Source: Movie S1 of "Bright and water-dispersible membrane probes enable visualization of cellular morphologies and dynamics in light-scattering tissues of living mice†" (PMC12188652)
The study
The authors make a squaraine-based fluorescent membrane dye, dSQ12AQ, designed to disperse in water and to fluoresce when bound to lipid membranes. They inject it into the bloodstream of live mice and test it by two-photon microscopy in light-scattering tissues.

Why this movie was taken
It is the time-lapse test of the dye in skull bone marrow, imaged without thinning the bone. The mouse received 100 µL of dye at 10 mg/mL intravenously; imaging was 5 h later with 1100 nm excitation. No genotype or disease treatment is given. Green/yellow-green is dye fluorescence (560–685 nm); cyan/blue is second-harmonic signal (500–550 nm), a label-free signal typically from fibrillar collagen, as in bone. Single panel, merged colours. The printed clock runs from 0.0 to 30.2 min over 30 frames, about 1 min apart. Scale bar 100 µm. Whether each frame is one plane or a projection is not stated.

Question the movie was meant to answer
What does the injected dye label in living skull bone marrow, and what, if anything, changes there over time?

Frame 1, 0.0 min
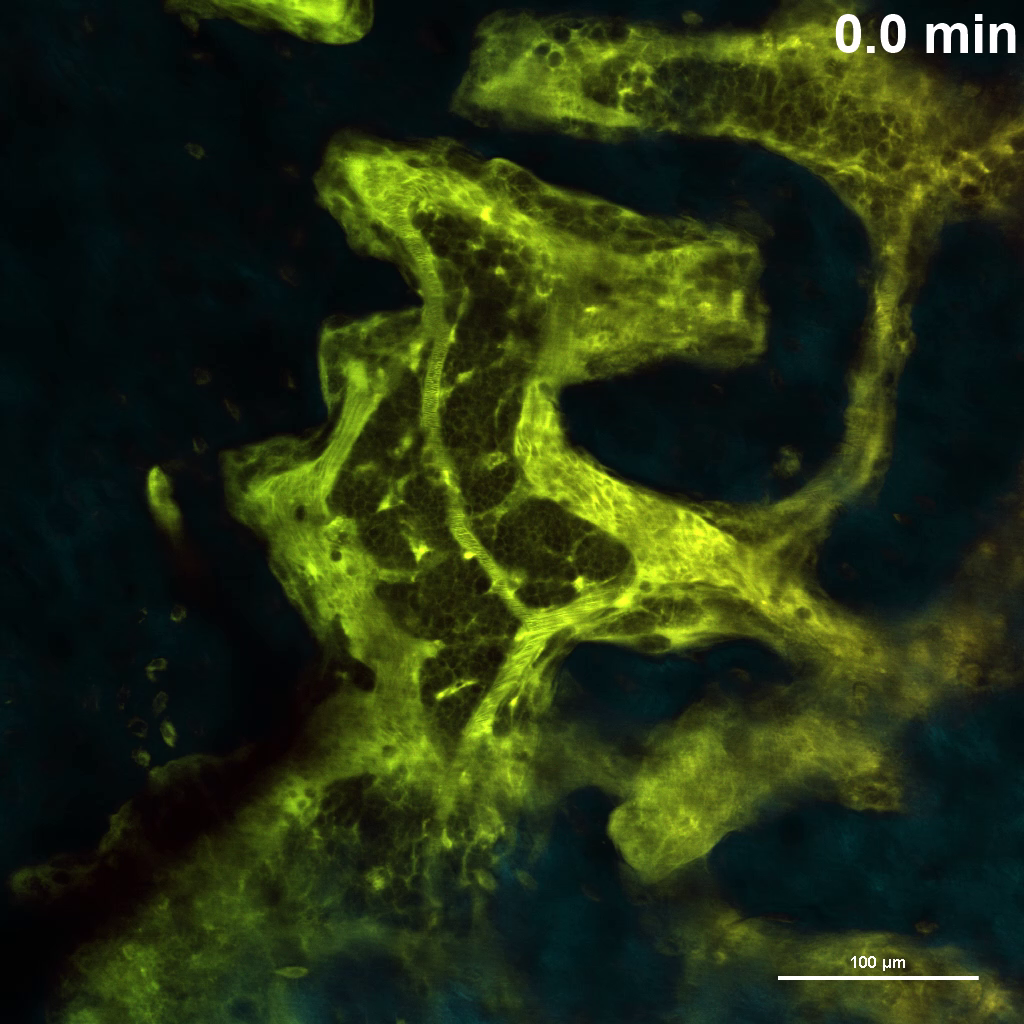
Skull marrow is a blood-forming tissue packed into cavities within bone. Haematopoietic cells fill the space between thin arterial vessels and wide, leaky sinusoids, whose fenestrated endothelium normally lets solutes and mature blood cells cross between marrow and circulation. Macrophages and reticular stromal cells support these cells, while osteocytes occupy the surrounding matrix. The experiment asks which of these membranes dSQ12AQ reaches from the blood, and whether the labelled cells move or change over half an hour.

Five hours after injection, the dye is brightest in the vascular network: broad channels roughly 20–60 µm wide, probably sinusoids, wrap around the marrow, and a vessel about 10 µm wide, probably an arteriole or capillary, crosses it. Fine stripes in that vessel and streaks in the wider ones probably come from blood cells moving during the scan, so blood is likely flowing. Between vessels, packed cells 6–8 µm across show faint outlines around dark interiors, so dye has left the blood and marks their surfaces. Scattered bright, irregular or stellate cells may be macrophages or stromal cells that accumulated it. Isolated small profiles in the bone, with its weak second-harmonic signal, are probably osteocytes, suggesting that dye also reaches their lacunae. One frame cannot establish movement.

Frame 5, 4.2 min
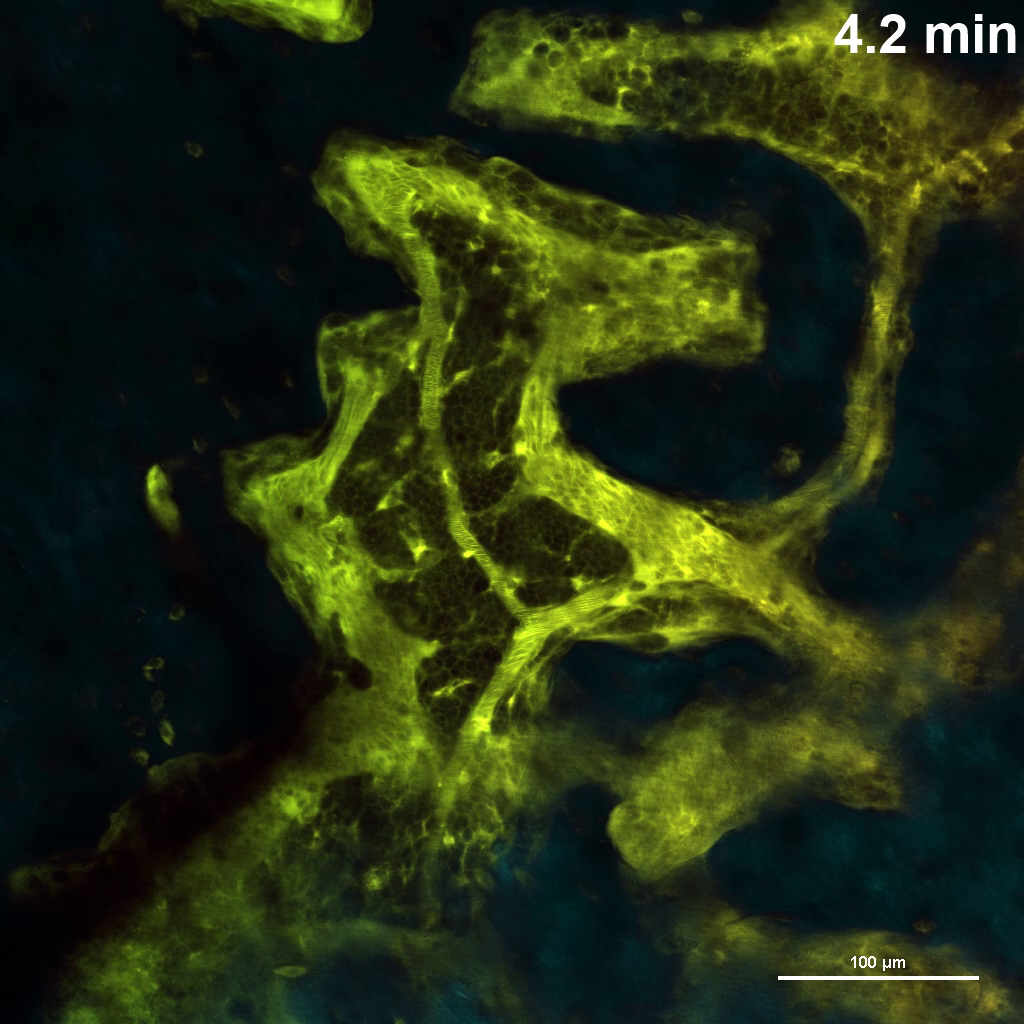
Blood keeps moving through the marrow while a few white blood cells hold to the vessel walls, which fits a living, perfused tissue. In the wide sinusoid bordering the packed haematopoietic cells, the mottled pattern of blood cells is different in every frame, and the narrow vessel keeps its fine striping, so these textures do come from flowing cells.

Dark round cells whose interiors exclude the dye, probably leukocytes, behave differently. One near the vessel junction stays round until 3.1 min, then is stretched along the wall by 4.2 min, as a crawling leukocyte would be. Another sits in the sinusoid's bend from 2.1 min and seems to flatten against the bone-side wall by 4.2 min, while two more hold in the bend from about 3.1 min, one at each end. Free-flowing cells would leave in seconds, so these are probably adhering to or crawling along the endothelium; exit through the wall is not shown.

Most bright stellate cells stay put, and the small changes in a few outlines could be process movement or slight focal drift. Dye signal in the packed marrow has already fallen by about 15%, more than in most of the blood, so the stationary cells are losing signal, perhaps by photobleaching.

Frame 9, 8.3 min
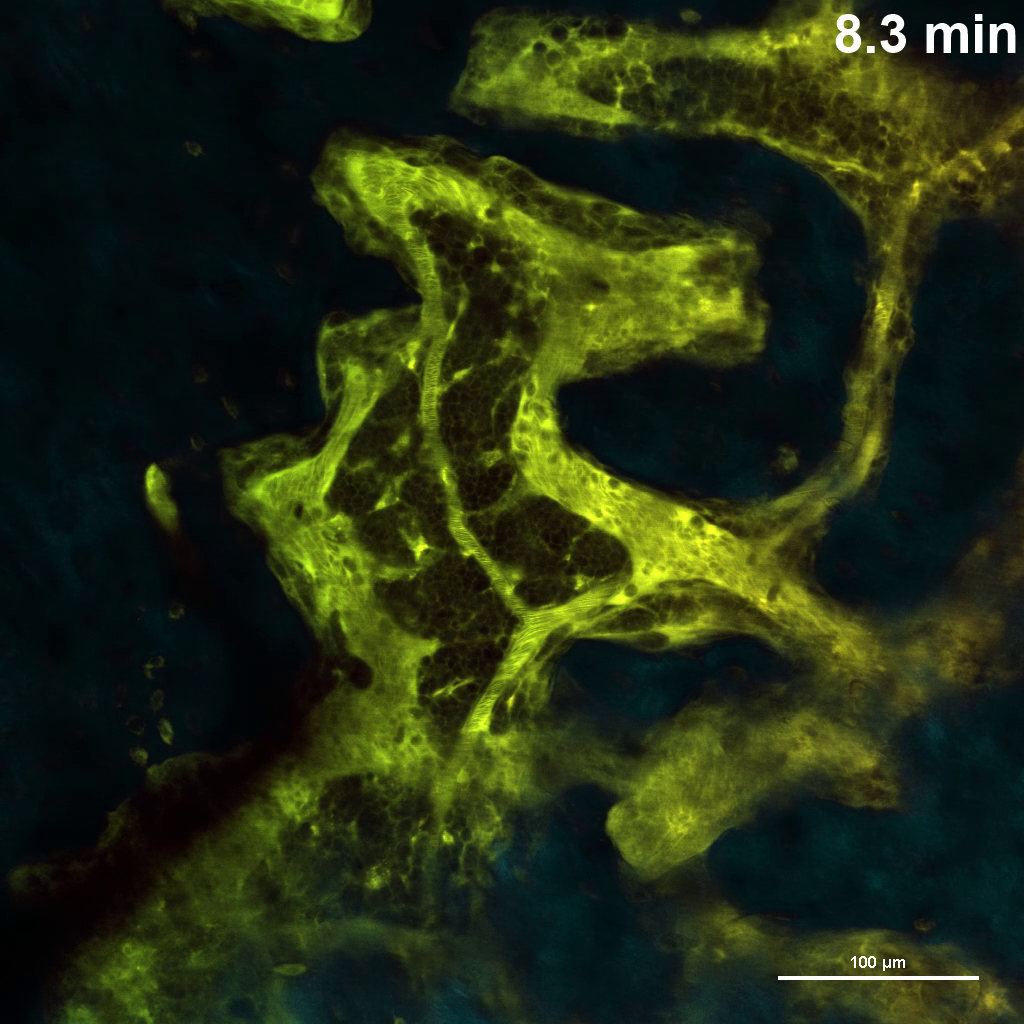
White blood cells are becoming more numerous in the sinusoid's neck, the narrow bend beside the packed marrow, while one crawls along a wall nearby. A few dye-excluding cells were already held in the neck from about 3 min, one at its far end, away from the vessel junction, and one on the marrow-side wall. From about 7 min more appear between them, and by 8.3 min several sit among remaining flow streaks, with another on the bone-side wall beyond the neck. Similar cells show in the sinusoid across the marrow.

The cell at the vessel junction is bent and elongated at 5.2 min, looks pale and hard to define at 6.3–7.3 min, and is round again by 8.3 min about 7–8 µm from its first position. That is most simply one leukocyte crawling along the endothelium and stopping, although replacement is possible while it is indistinct.

Sharp, round outlines mean cells that are slow or stationary during the scan, probably held by endothelial adhesion molecules. Sluggish local flow could also let them collect, and inflammation from dye, preparation or laser could promote adhesion. Whether they arrived in the blood or emerged from the marrow is not visible. Packed marrow cells keep their places but dim further, to roughly 70–80% of their first signal, while the blood stays comparatively bright.

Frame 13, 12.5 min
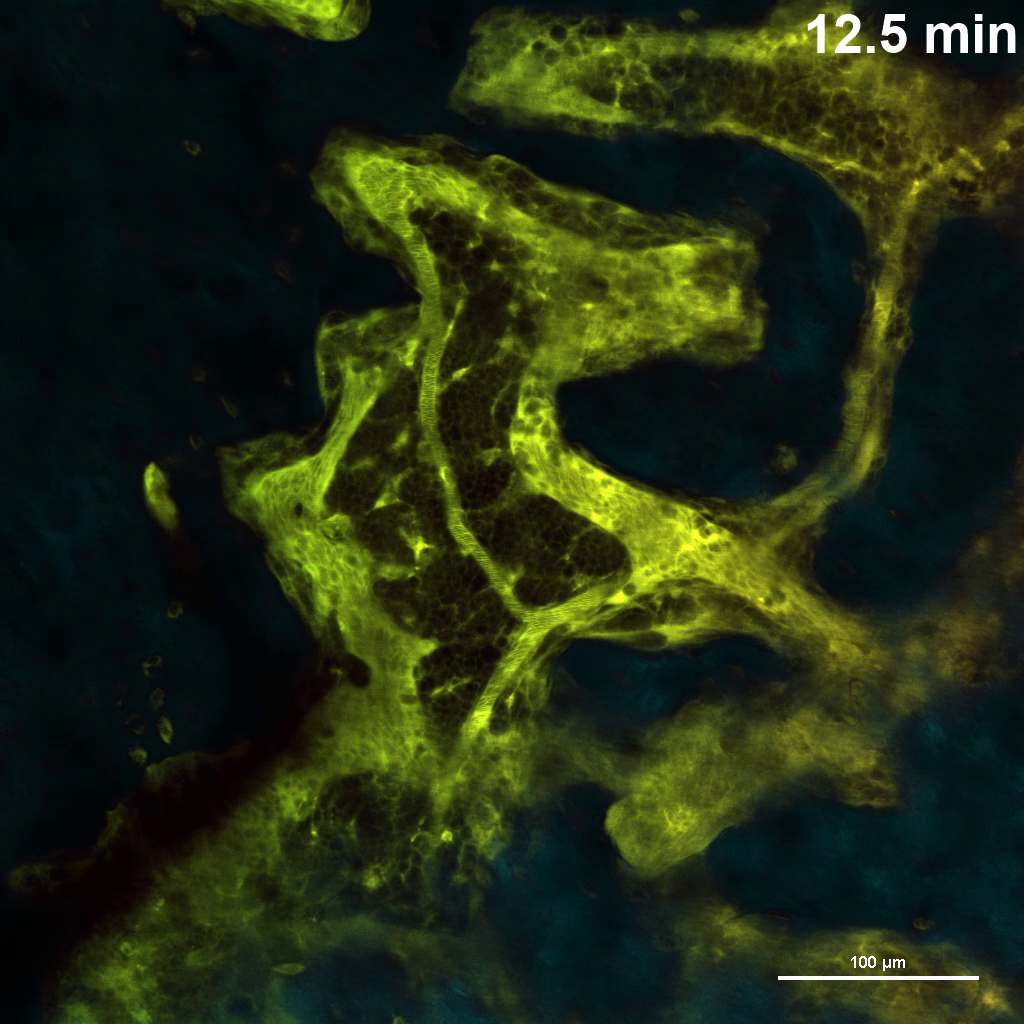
White blood cells now crowd the sinusoid's neck. At 9.4–10.4 min dye-excluding cells share it with streaked blood, and by 11.5–12.5 min about ten fill much of its roughly 20 µm width, outlined by bright membrane or dyed plasma. Most change places each minute, as expected if cells crawl, detach and are replaced, but the cell at the far end stays in one spot from about 3 to 11.5 min, which favours firm adhesion, probably integrin-mediated.

A second group holds lower along the walls. A cell on the bone-side wall beyond the neck stays from 8.3 to 11.5 min and is not clear at 12.5 min, and one or two sit on the marrow-side wall from about 9.4 min. In a side channel across the marrow, dark cells appear in different positions at 9.4–11.5 min and are gone from its straight part at 12.5 min, so these are brief stops or slow passages. Attachment is therefore reversible for some cells and longer for others. Exit through the wall remains unseen.

Striping persists in the narrow vessel, so crowding has not stopped perfusion there, and the cell near the vessel junction has settled in its new place. Packed marrow and stellate cells hold position. The packed cells keep dimming, to about two-thirds of their first signal in much of the marrow, while the blood stays bright, so blood renews its dyed components and the packed cells apparently do not as fast.

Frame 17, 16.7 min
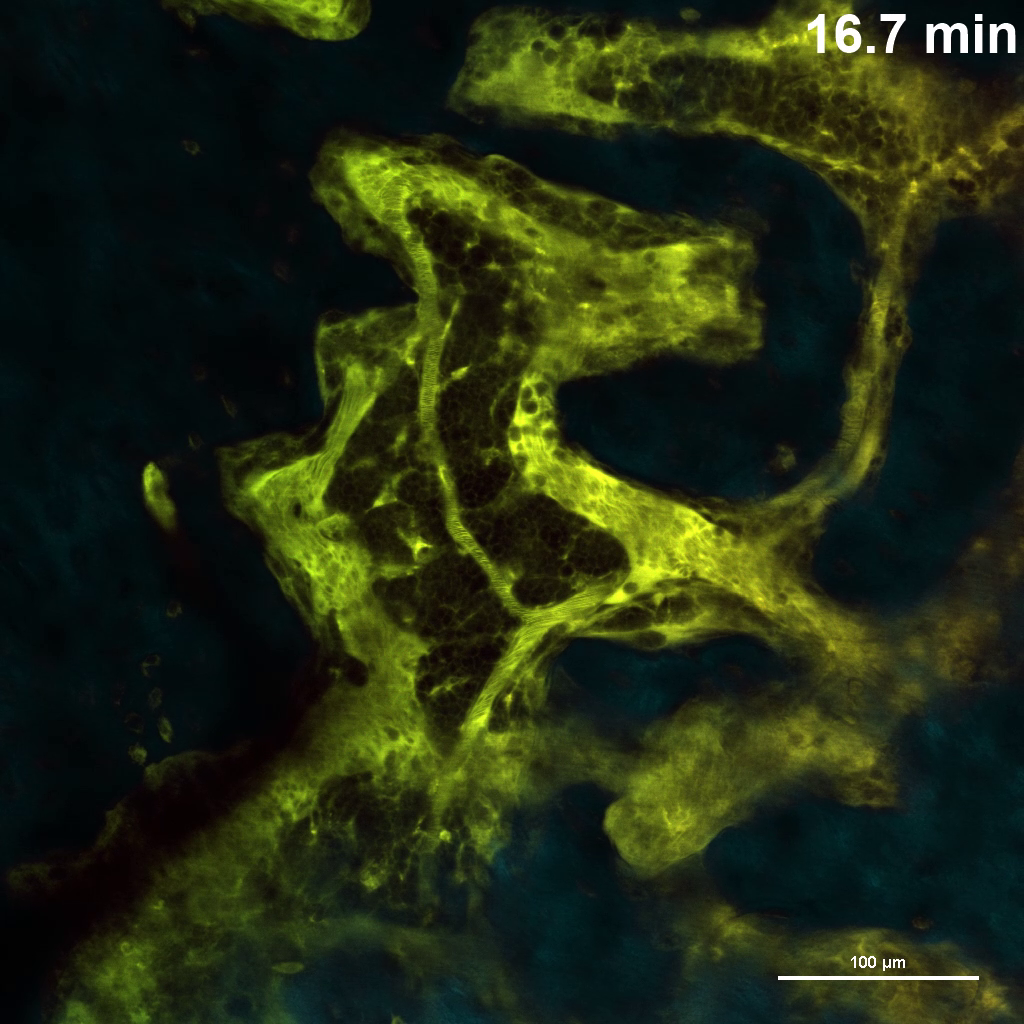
White blood cells still fill the sinusoid's neck, and one of them now takes up a lasting place. Dye-excluding cells with dark interiors of roughly 5–8 µm stay crowded there from 13.6 to 16.7 min, with bright membranes or dyed plasma squeezed between them. Their arrangement keeps changing, but from 15.6 min a round cell is seated on the marrow-side wall near the neck's exit and is still there at 16.7 min. Integrin-mediated arrest could hold such a cell, while crowding in a slow, narrow segment could retain its neighbours.

The neck is not plugged. In the companion recording at another depth of the same field, taken over the same minutes, much of the neck remains streaked by moving blood, so the cluster probably occupies one side or layer of the vessel. In the wider sinusoid beyond it, texture varies between resolved cell outlines and smoother streaks, so flow there probably fluctuates. The narrow vessel keeps its striping.

The cell near the vessel junction has stayed in its present place since 8.3 min, which favours firm adhesion, or a perivascular position, over slow passage. No cell is seen crossing the wall. Packed marrow and stellate cells keep their positions, but marrow signal is now about 50–70% of its starting value while most of the blood loses far less.

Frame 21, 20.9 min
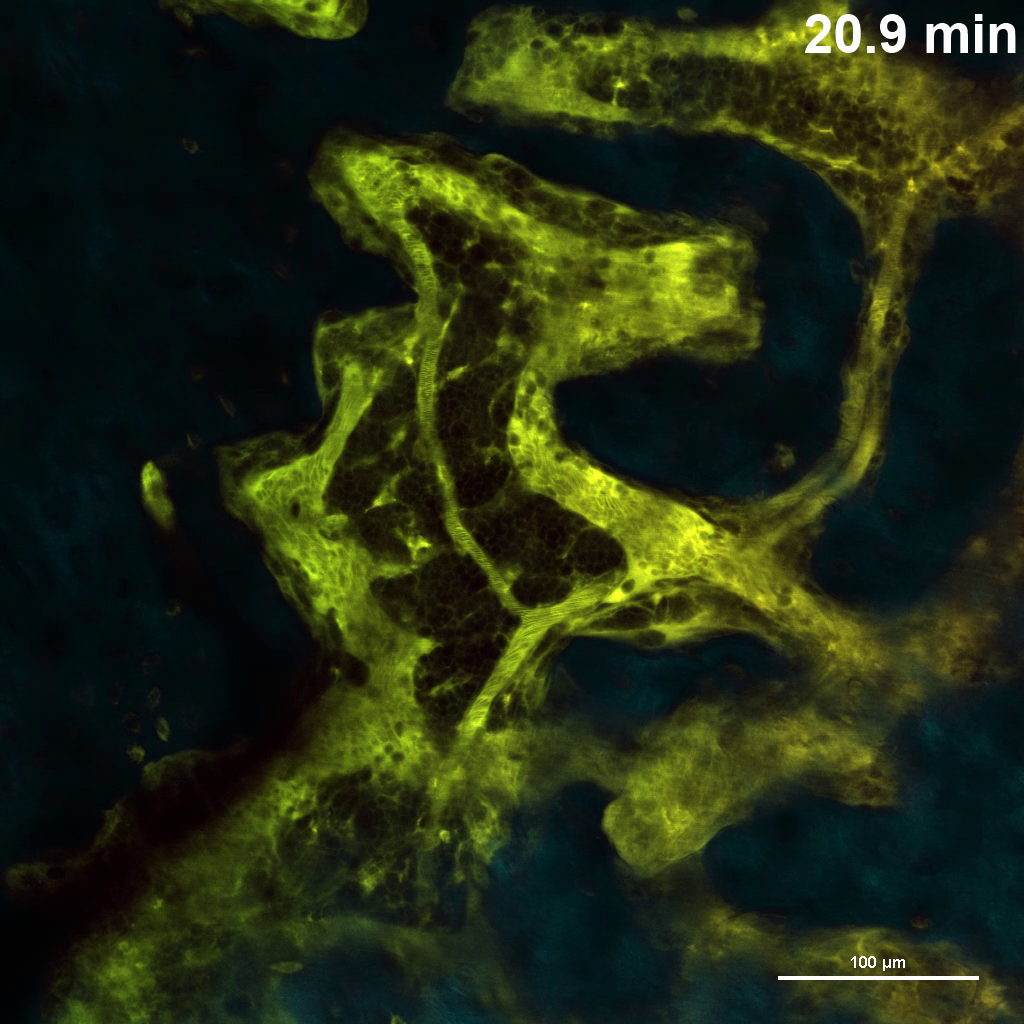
The white blood cells in the sinusoid's neck now include both settled and shifting cells. The round cell on the marrow-side wall near the exit holds almost the same spot from 15.6 to 20.9 min, whereas those closer to the far end rearrange each minute and are spread along the neck by 20.9 min. Firm adhesion of that one cell, with crawling or slow passage of its neighbours, fits better than lasting arrest of the whole group. The cell near the vessel junction also remains in place, although its outline elongates at times, as an attached leukocyte's might.

The neck is not the only gathering place. In the broad sinusoid at the opposite end of the marrow, several dye-excluding cells stand close together by 20.9 min where few were clear at the start. Another dark cell stays beside the mouth of the narrow vessel from about 16.7 to 20.9 min, while striping there shows continued perfusion. Blood beyond the neck varies between cell outlines and smoother texture, so its flow probably fluctuates.

The central stellate cell, probably a macrophage, begins to lose its compact star shape, and a ring-like bright cell beside the neck has nearly faded. Packed marrow cells and osteocyte profiles dim as well, with marrow at about half to two-thirds of its first signal. The same marrow fading at another depth argues against focal drift alone and favours bleaching of dye that is not quickly replaced.

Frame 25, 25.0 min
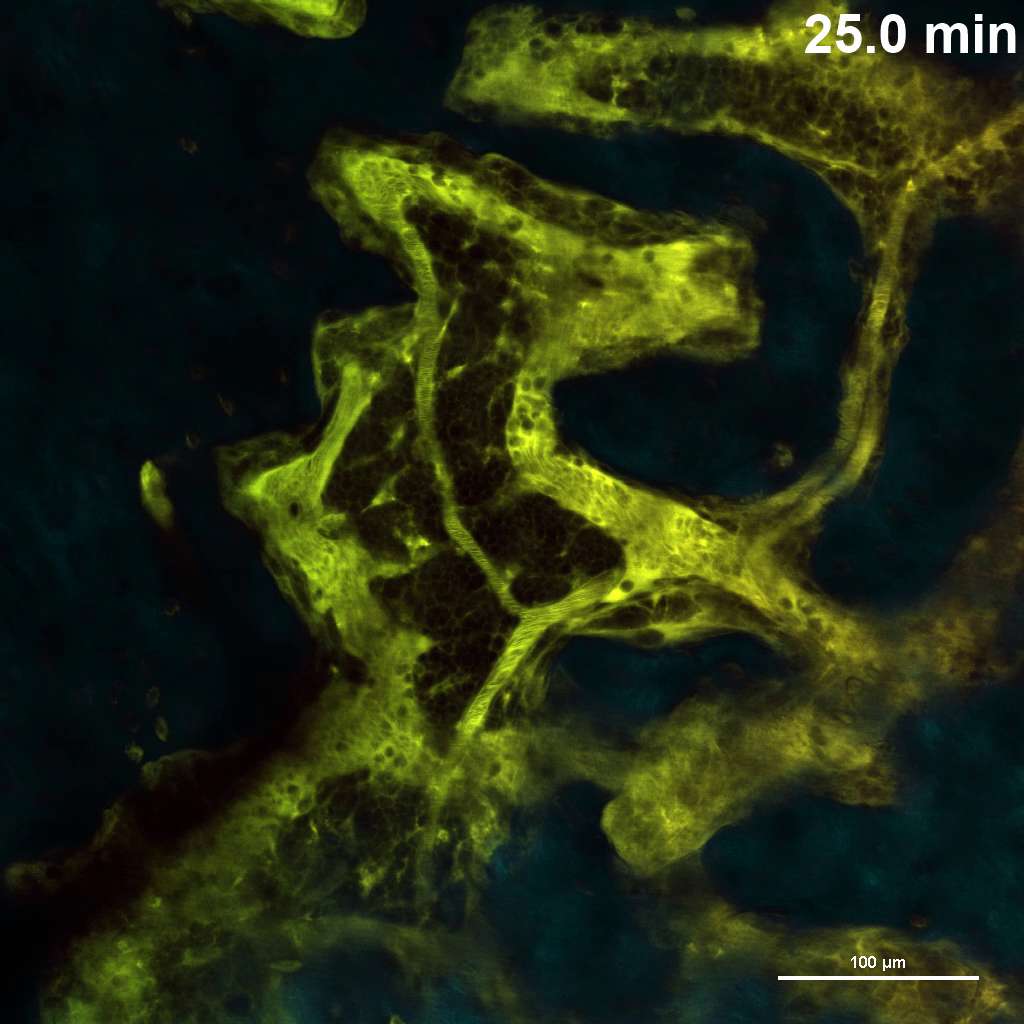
More of the white blood cells in the sinusoid's neck are now holding their places. By 22.9 min large dye-excluding cells stand side by side across it, and through 25.0 min a pair at the far end keeps nearly the same position. The cell on the marrow-side wall near the exit has been there since 15.6 min, more than nine minutes, while cells between these rearrange. That suggests a mixture of firmly adherent cells and slower-moving neighbours, although replacement between frames is possible. The bright gaps are probably dyed plasma or membrane between the cells.

Adhesion also spreads to other walls. Just beyond the neck, dark cells appear on the bone-side wall by 24.0–25.0 min, and one lodges from 22.9 min at the edge of the marrow island facing the wide sinusoid. In the broad sinusoid at the opposite end of the marrow, the group of dye-excluding cells has grown to several side by side. So whatever retains these cells is not confined to the neck.

Blood beyond the neck alternates between resolved cell outlines and smoother texture, so it fluctuates without stopping, and the narrow vessel stays striped. The cell by the junction stays put. Packed marrow cells keep their places but continue to dim, to about 40–60% of their first signal, with little change in the bone's second-harmonic signal. No wall crossing is seen.

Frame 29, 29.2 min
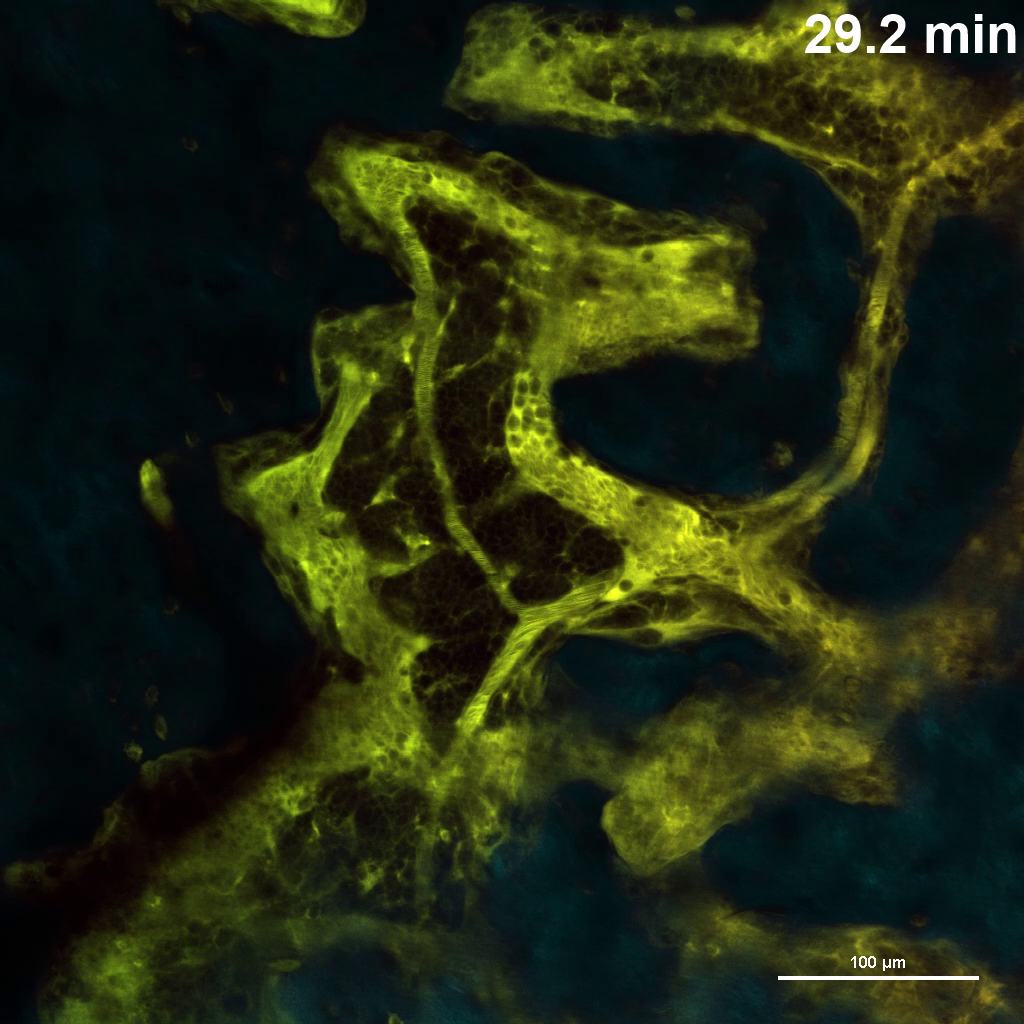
White blood cells pack the sinusoid's neck densely, flattening against one another. By 29.2 min, roughly ten dye-excluding cells stand in two or three files, outlined by dyed membrane or plasma. The pair at the far end and the cells along the marrow-side wall hold nearly the same places throughout, while those between shift each minute, so firm adhesion probably anchors part of the group and crowding retains the rest. At another depth of the same neck, recorded over the same minutes, blood is still mostly streaked, so the cluster narrows the vessel without plugging it.

One leukocyte appears to crawl. A dark cell on the bone-side flank of the wide sinusoid beyond the neck is in a slightly different place each minute from 26.1 to 29.2 min, covering about 8 µm, or 2–3 µm per minute. Flowing blood would have carried it away in seconds, so attachment to the wall is the simplest reading. Other dark cells keep their places on the bone-side wall just past the neck and at the edge of the marrow island.

Blood beyond the neck shows a coarse cell mesh in most frames, implying slow but continuing flow, and the narrow vessel remains striped. The cell by the junction has kept its present place for about 21 min. Packed marrow cells stay put but have dimmed to about a third to a half of their first signal. No cell visibly crosses the wall.

